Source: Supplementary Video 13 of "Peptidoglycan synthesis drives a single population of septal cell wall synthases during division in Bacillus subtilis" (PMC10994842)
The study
The authors use live single-molecule imaging to study how the cell wall synthesis machinery behaves at the division septum of the rod-shaped bacterium Bacillus subtilis, and how it relates to the cytoskeletal protein FtsZ. They follow PBP2B, a transpeptidase that crosslinks septal cell wall.

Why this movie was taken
It is one of the example recordings used to follow the fluorescence of individual PBP2B spots over time. One septum is filmed end-on, in a cell held upright in an agarose micro-hole, so the plane of the septum lies in the image. Strain SH147 (Δhag) makes HaloTag-PBP2B as its only PBP2B (100 µM IPTG), plus a low level of GFP-FtsZ, used to find septa. Minimal medium, 30 °C, no drug. Only a fraction of HaloTag-PBP2B is labelled, with JFX554 dye (100 pM); the greyscale signal is this dye, excited at 561 nm. Single panel; 500 ms exposures every 1 s; printed clock (min:s) 00:00 to 02:28. Scale bar 1 µm.

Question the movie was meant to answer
How do the position and brightness of labelled PBP2B spots at the septum behave over time, and what might this say about the number of copies in a spot?

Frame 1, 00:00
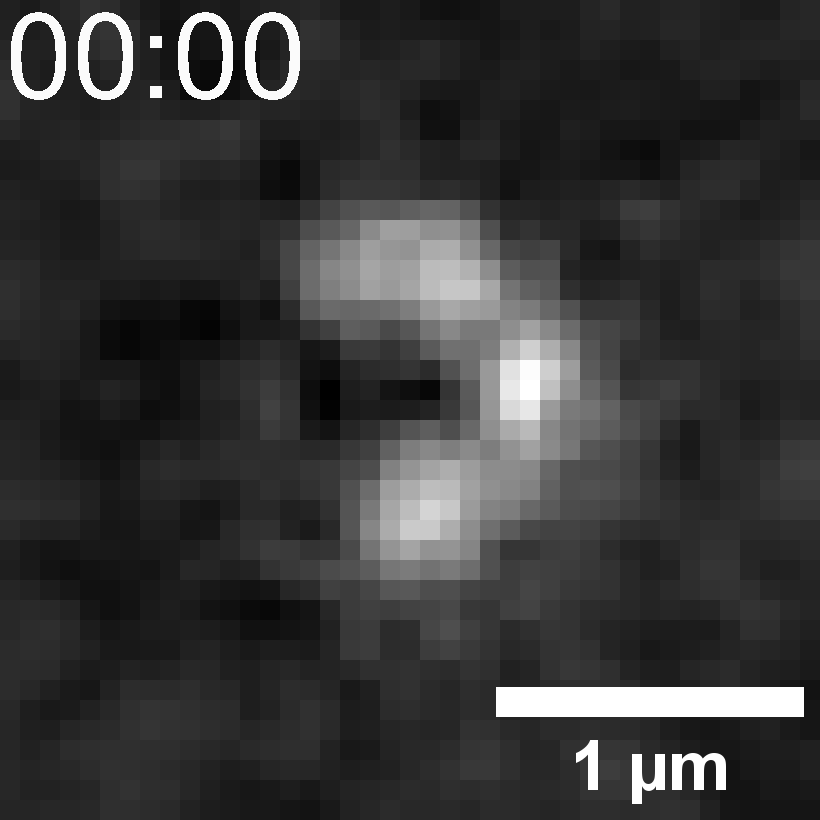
This *Bacillus subtilis* cell is building the cross-wall that will split it in two, and we look along its axis into the ring where that wall grows inward. FtsZ filaments treadmill around the inner membrane face and organise the division machinery. PBP2B, a membrane-anchored transpeptidase, crosslinks new peptidoglycan made by its glycosyltransferase partner, FtsW. In other work, PBP2B molecules travel processively around the septum at tens of nanometres per second, and whether FtsZ treadmilling or synthesis itself drives them has been debated. Here the spots' paths test for movement, while stepwise losses of brightness, as dyes bleach, could count the labelled copies in each.

Labelled PBP2B now lies at three main sites on one side of the ring: a broad patch, the brightest compact spot and a third spot, joined by fainter signal. They fit an arc of a circle roughly 0.8 µm across, so the septum is probably still wide open. Molecules diffusing freely in the membrane would blur out over 500 ms, so these are probably bound or slow. The elongated patch probably holds several molecules, and the unequal brightness suggests unequal copy numbers, though one frame cannot prove it. The dark side may simply carry unlabelled PBP2B.

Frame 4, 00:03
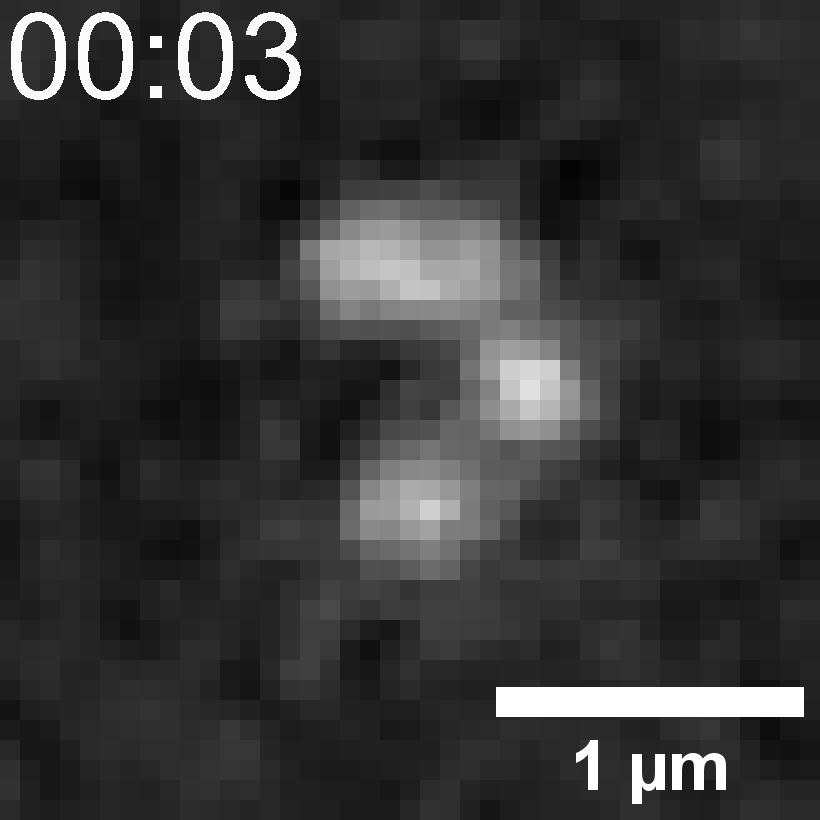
The septum holds its labelled PBP2B in place over these three seconds: all three sites keep their positions on the ring to within about one camera pixel (roughly 65 nm). A molecule moving steadily at a few tens of nanometres per second would cover about 50 to 150 nm in that time, so the faster end of that range looks unlikely for the two compact spots, but slow processive movement could still be hidden. Staying put fits PBP2B held in division complexes or bound to septal wall, rather than diffusing freely.

The brightest spot dims at one second and then largely recovers, so this was not permanent bleaching of a dye; blinking, noise or a brief shift in focus could each explain it. No lasting brightness step is clear yet, so copy number stays open. The broad patch remains elongated while its brightest part wavers, which still suggests several neighbouring molecules without resolving them.

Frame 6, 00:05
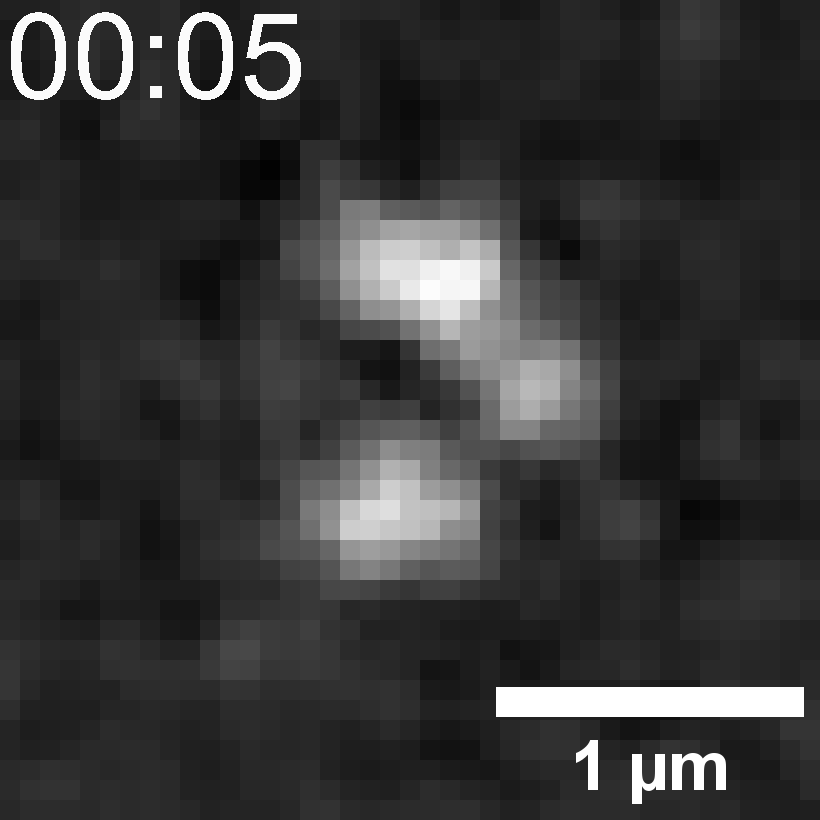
The labelled PBP2B shifts its balance around the septum over these two seconds, and some of it may be moving along the ring. The broad patch loses signal at its far end and brightens at the end facing the middle spot, while the third spot's signal shifts about a pixel (65 nm) away from that spot. Both shifts run the same way round the ring but point in opposite directions across the cell, so simple drift cannot explain them. A few tens of nanometres per second would suffice, as for processive PBP2B, but unequal flicker among neighbouring molecules could mimic it.

The middle spot stays in place but is dimmer in both later frames, so it is no longer the brightest. One dye may have bleached, though it dimmed and recovered before. The patch and third spot brighten, which bleaching cannot cause; blinking, noise, focus changes or converging molecules could. Copy number remains open.

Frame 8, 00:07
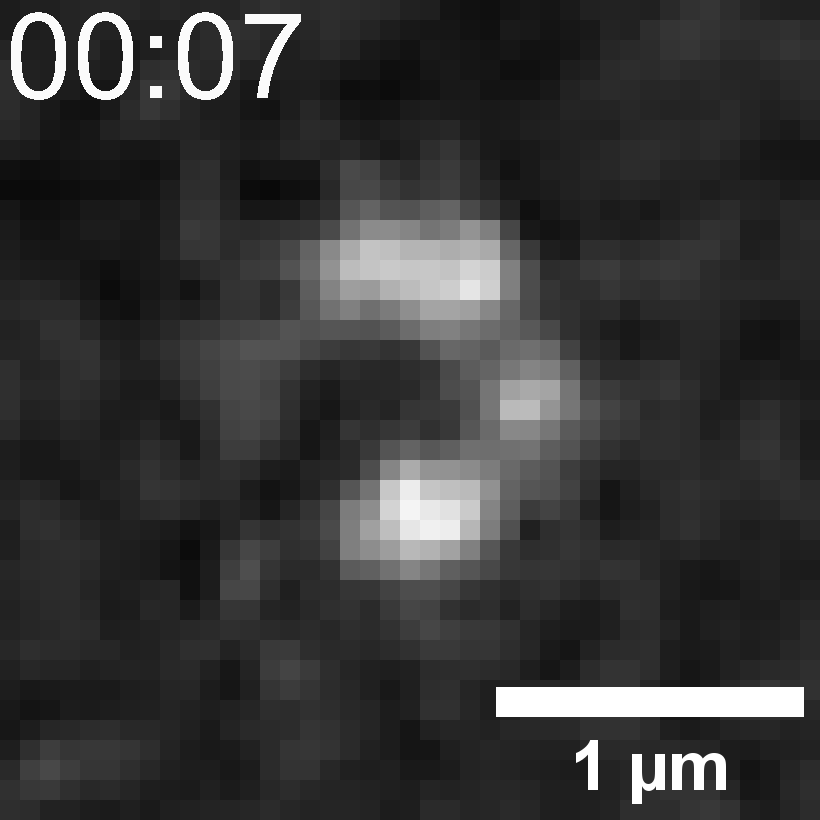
The septum still holds labelled PBP2B at the same three sites, but the third spot's signal drifts back toward the middle spot, by roughly 100 nm over two seconds. That reverses its earlier shift, so my suggestion of steady travel one way round the ring is weaker. The speed would suit processive PBP2B, but a single processive molecule should not turn back so soon. Probably two or more unresolved molecules flicker unequally and pull the apparent centre back and forth, though a real change of direction remains possible.

The broad patch now separates into two maxima roughly 0.3 µm apart, which strengthens the case for at least two labelled molecules or clusters. The middle spot brightens and then dims again, so its earlier loss was not clearly a bleaching step. On the formerly dark side, faint signal in both new frames roughly follows the ring, perhaps weakly detected or briefly visiting PBP2B.

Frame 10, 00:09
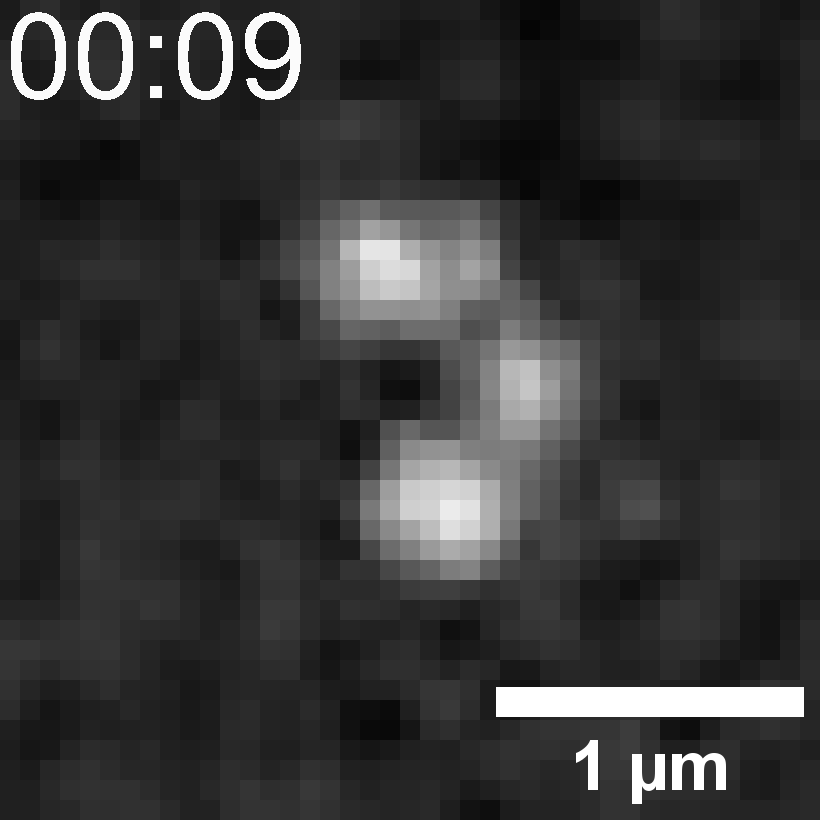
The septum's broad patch begins to lose labelled PBP2B signal at one end. Both ends are bright at 00:08, but by 00:09 the end facing the middle spot has lost nearly half its brightness while the far end stays bright about 0.3 µm away. One molecule crossing that gap in a second would far outpace processive PBP2B, so separate labelled copies probably sit at each end. On the near side, one of several dyes may have gone dark, or a single dye may have bleached, blinked or left partway through the exposure. A lasting loss would favour bleaching or departure.

The third spot's centre moves on toward the middle spot by roughly 80 nm in two seconds, at a speed compatible with processive travel. Because this continues the previous interval's direction, directed movement is again plausible, although the spot's changing shape still allows unequal flicker. The middle spot stays within about a pixel. The faint signal on the opposite side has largely gone, so it was brief binding or noise.

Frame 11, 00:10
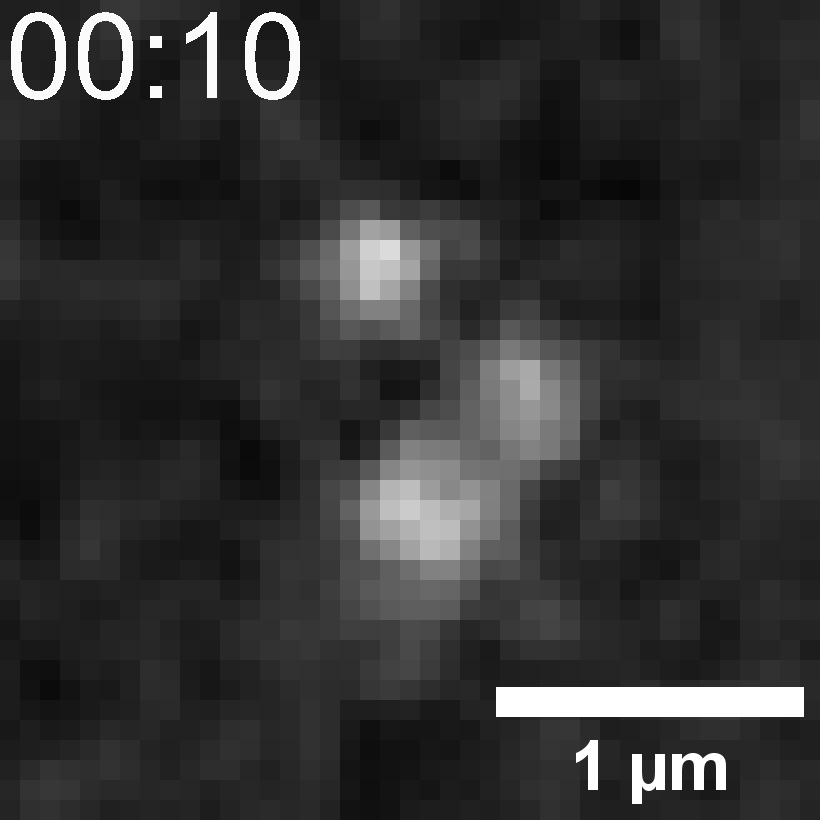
The septum's broad patch now contains one compact spot of PBP2B. The end facing the middle spot, already dimmed at 00:09, has faded almost to background, while the far end holds its position and most of its brightness. The loss has therefore lasted and deepened, which favours dye bleaching or departure of the labelled PBP2B over a one-frame blink, although a longer dark state remains possible. The surviving spot is now isolated enough for its later brightness steps to be informative about copy number.

The third spot dims and its centre moves roughly 60 to 90 nm back away from the middle spot. This second reversal weakens my last suggestion of directed travel. Its signal now stretches between two weak maxima, so unequal flicker among unresolved molecules is more likely. The middle spot stays in place but dims and elongates along the ring, so it too may contain more than one molecule, though noise could produce this shape.

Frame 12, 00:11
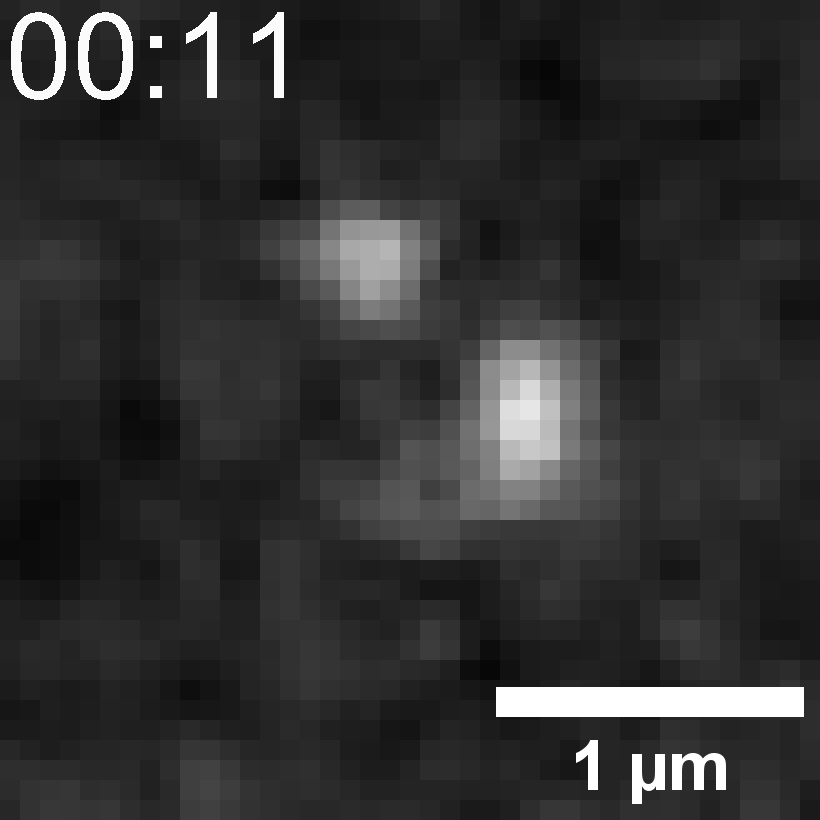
The septum loses nearly all labelled PBP2B signal at the third spot within one second, leaving only a faint trace connected to the middle spot. Both of its weak maxima vanish together, which weakens my reading of independently flickering molecules: one dye with a noisy or motion-blurred image, or several copies leaving together, would explain this more simply. Bleaching, a dark state or release from the division complex could each cause the drop, and later frames can test whether it lasts.

The middle spot brightens strongly and its centre shifts by about a pixel toward the lost site. A dye returning from a dark state or newly arriving PBP2B could explain this. The lost molecule itself would have had to cross roughly 0.5 µm, far too fast for processive travel, though release and rapid membrane diffusion remain possible. The surviving broad-patch spot stays put and dims modestly, within its usual flicker, so it gives no copy-number step yet.

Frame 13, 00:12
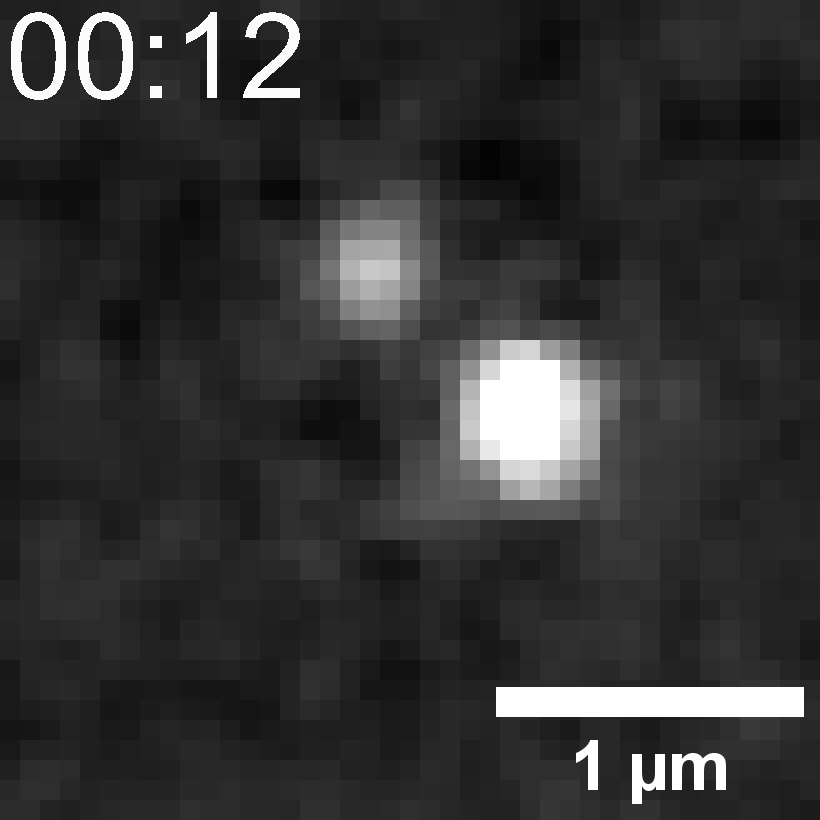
The septum gains labelled PBP2B signal at the middle spot, which jumps within one second to become far brighter than anything seen so far. The spot is clipped at its centre, so the true rise is larger than it looks and cannot be counted in dye units. The surviving broad-patch spot hardly changes, which argues against a shift in focus or illumination. Probably one or more labelled copies arrived by membrane diffusion and bound here, or dark dyes switched back on; the rise already begun at 00:11 could be either an earlier step or the same event caught partway through an exposure. Its centre stays within about a pixel, so the copies share one diffraction-limited site.

The third spot stays lost, with only a faint trace beside the middle spot, which favours bleaching or departure over a one-frame blink. Transfer of its dim signal alone seems too little to explain the middle spot's gain.

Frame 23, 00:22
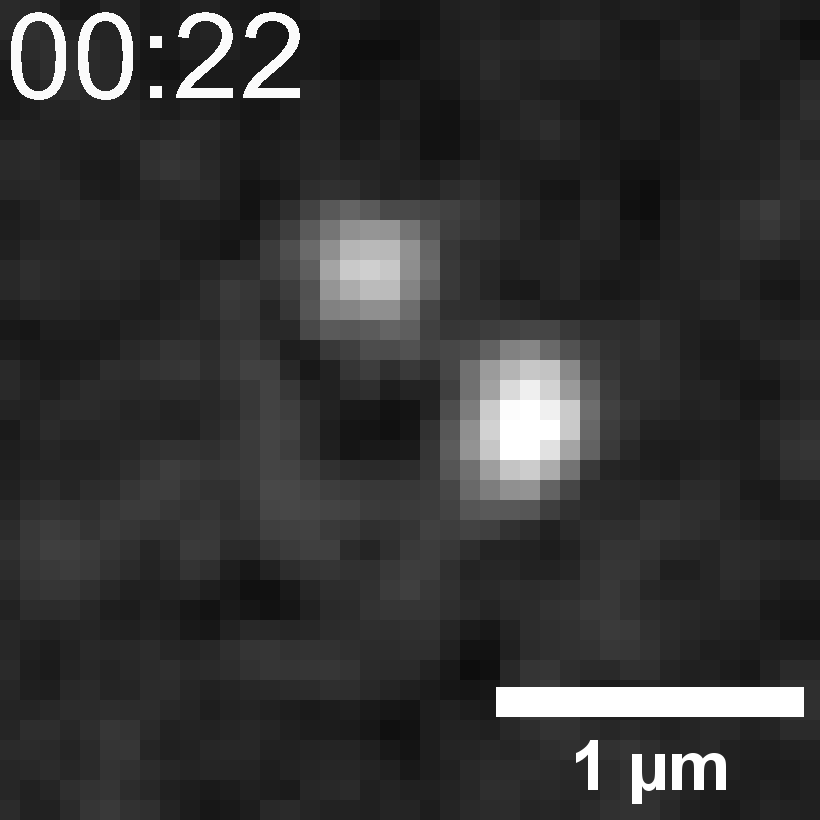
The septum's middle group of labelled PBP2B now seems to creep slowly along the ring, while the spot left from the broad patch stays fixed. In ten seconds the middle spot's centre advances about 40 nm toward the lost third site, roughly 4 nm/s, whereas the other spot wanders by less than about 20 nm, so movement of the whole cell is not the cause. The shift is smaller than a camera pixel and is still tentative. In *E. coli*, septal synthases engaged in wall synthesis move at about 9 nm/s, and those coupled to FtsZ at about 30 nm/s (PMC9525312), so slow synthesis-linked travel is possible at the middle site, while the fixed PBP2B is probably in a stalled or inactive complex, or bound to septal wall.

The middle spot stays very bright until 00:20, so its gain at 00:12 was not a brief flash. Judged from its unclipped edge, it is roughly two to two and a half times as bright as the other spot, so it probably holds several labelled copies at one site. Newly bound copies or reactivated dyes both remain possible. Its clipped core shrinks at 00:22, perhaps a first loss of dye, but one frame cannot separate this from flicker. The other spot keeps a similar, dimmer level without a clear step, compatible with fewer labelled copies, perhaps one. The third spot remains lost, favouring bleaching or departure.

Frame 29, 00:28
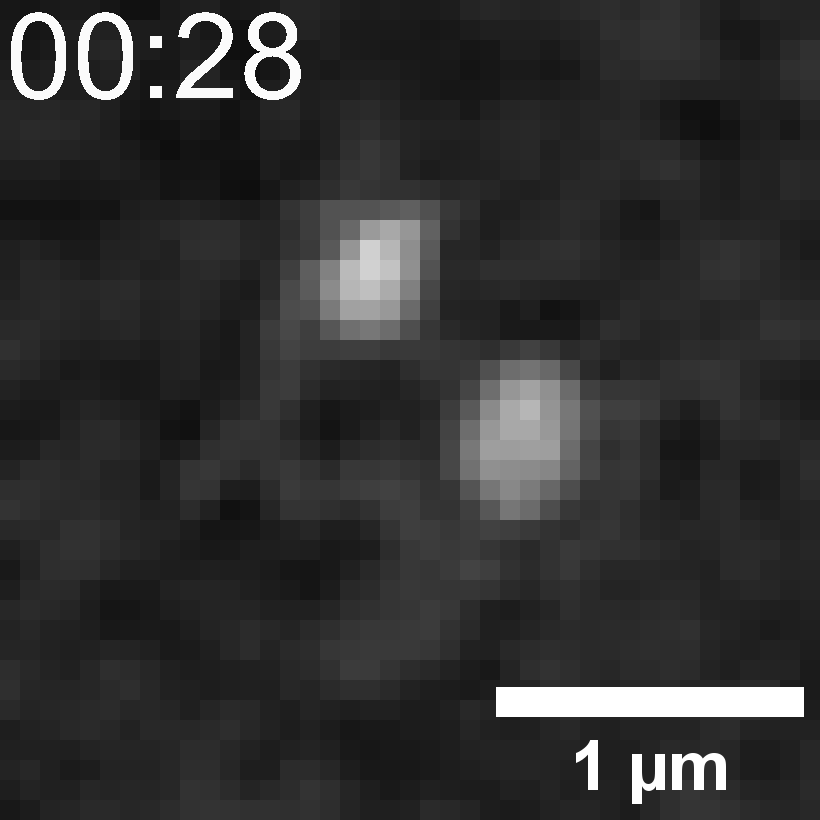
The septum's middle complex loses about half its labelled PBP2B signal between 00:26 and 00:28, while the spot left from the broad patch holds its brightness. The loss is therefore local to that site, not a change in focus or illumination. The middle spot is about twice as bright as the other spot through 00:26, so its smaller core at 00:22 was flicker rather than a lasting loss. It falls to an intermediate level at 00:27 and to the other spot's level at 00:28. Two dyes may have gone dark in turn, or one loss was caught partway through an exposure. A drop from about two units to one suggests that the spot held at least two labelled copies; bleaching, a dark state or release of PBP2B could each explain the loss.

The middle spot also keeps creeping toward the lost third site, by about 40 nm in these six seconds and about 65 nm since 00:12, and the halving of its brightness brings no obvious jump in position. The other spot stays put. If both copies were travelling together, they were probably held in one slowly moving complex, although the distance is still only about one camera pixel.

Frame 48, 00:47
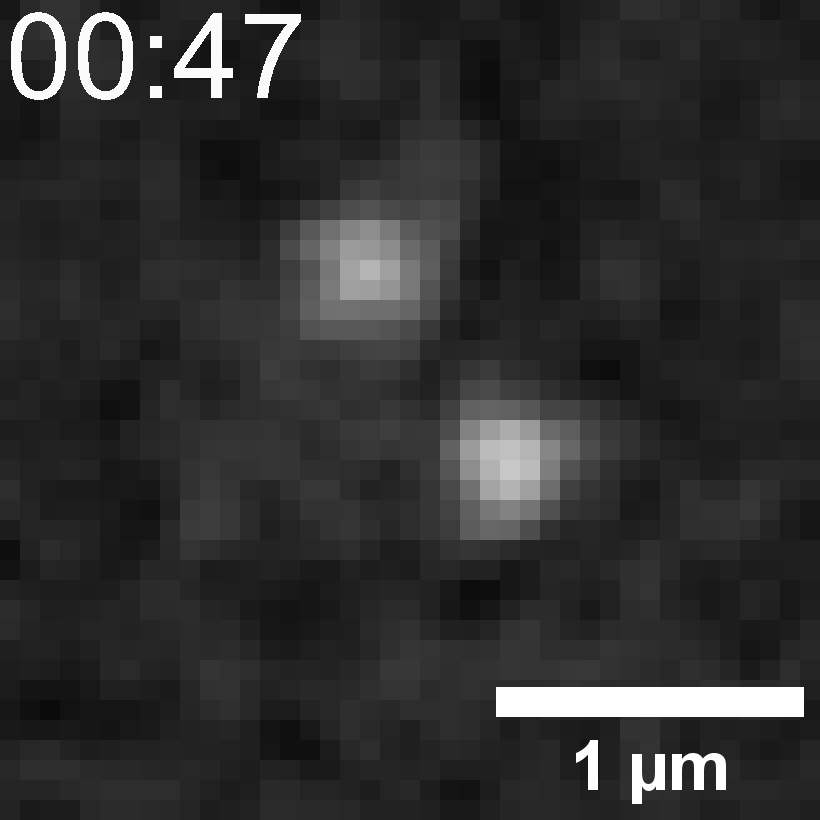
The septum carries one moving and one fixed spot of labelled PBP2B for these 19 seconds. The middle spot's centre advances about 90 nm toward the lost third site, at close to 5 nm/s, while the other spot stays within about half a pixel, so whole-cell drift cannot explain it. Since 00:12 the middle spot has travelled roughly 160 nm, keeping a constant distance from the ring's centre, as PBP2B following the septum's circumference should. Its pace is about the same before and after its brightness halved at 00:27–00:28, so the copy that went dark probably shared a complex with the one that remains. Two fixed copies could mimic the movement only if one faded as the other brightened, gradually and with their sum constant, which is less likely.

The speed is slower than the 9 nm/s of active septal synthases in *E. coli* (PMC9525312). In *S. aureus*, septal synthases slow down in minimal medium and at lower temperature (PMC10994846), so slow synthesis is a possible driver here, but nothing in the frames reports synthesis or FtsZ.

The two spots have similar, fluctuating brightness. The middle spot does not return to its former very bright level, so its loss probably reflects bleaching or departure rather than a short dark state. With no further clear step, each site probably carries one fluorescent copy, but only a final drop to background would test that.

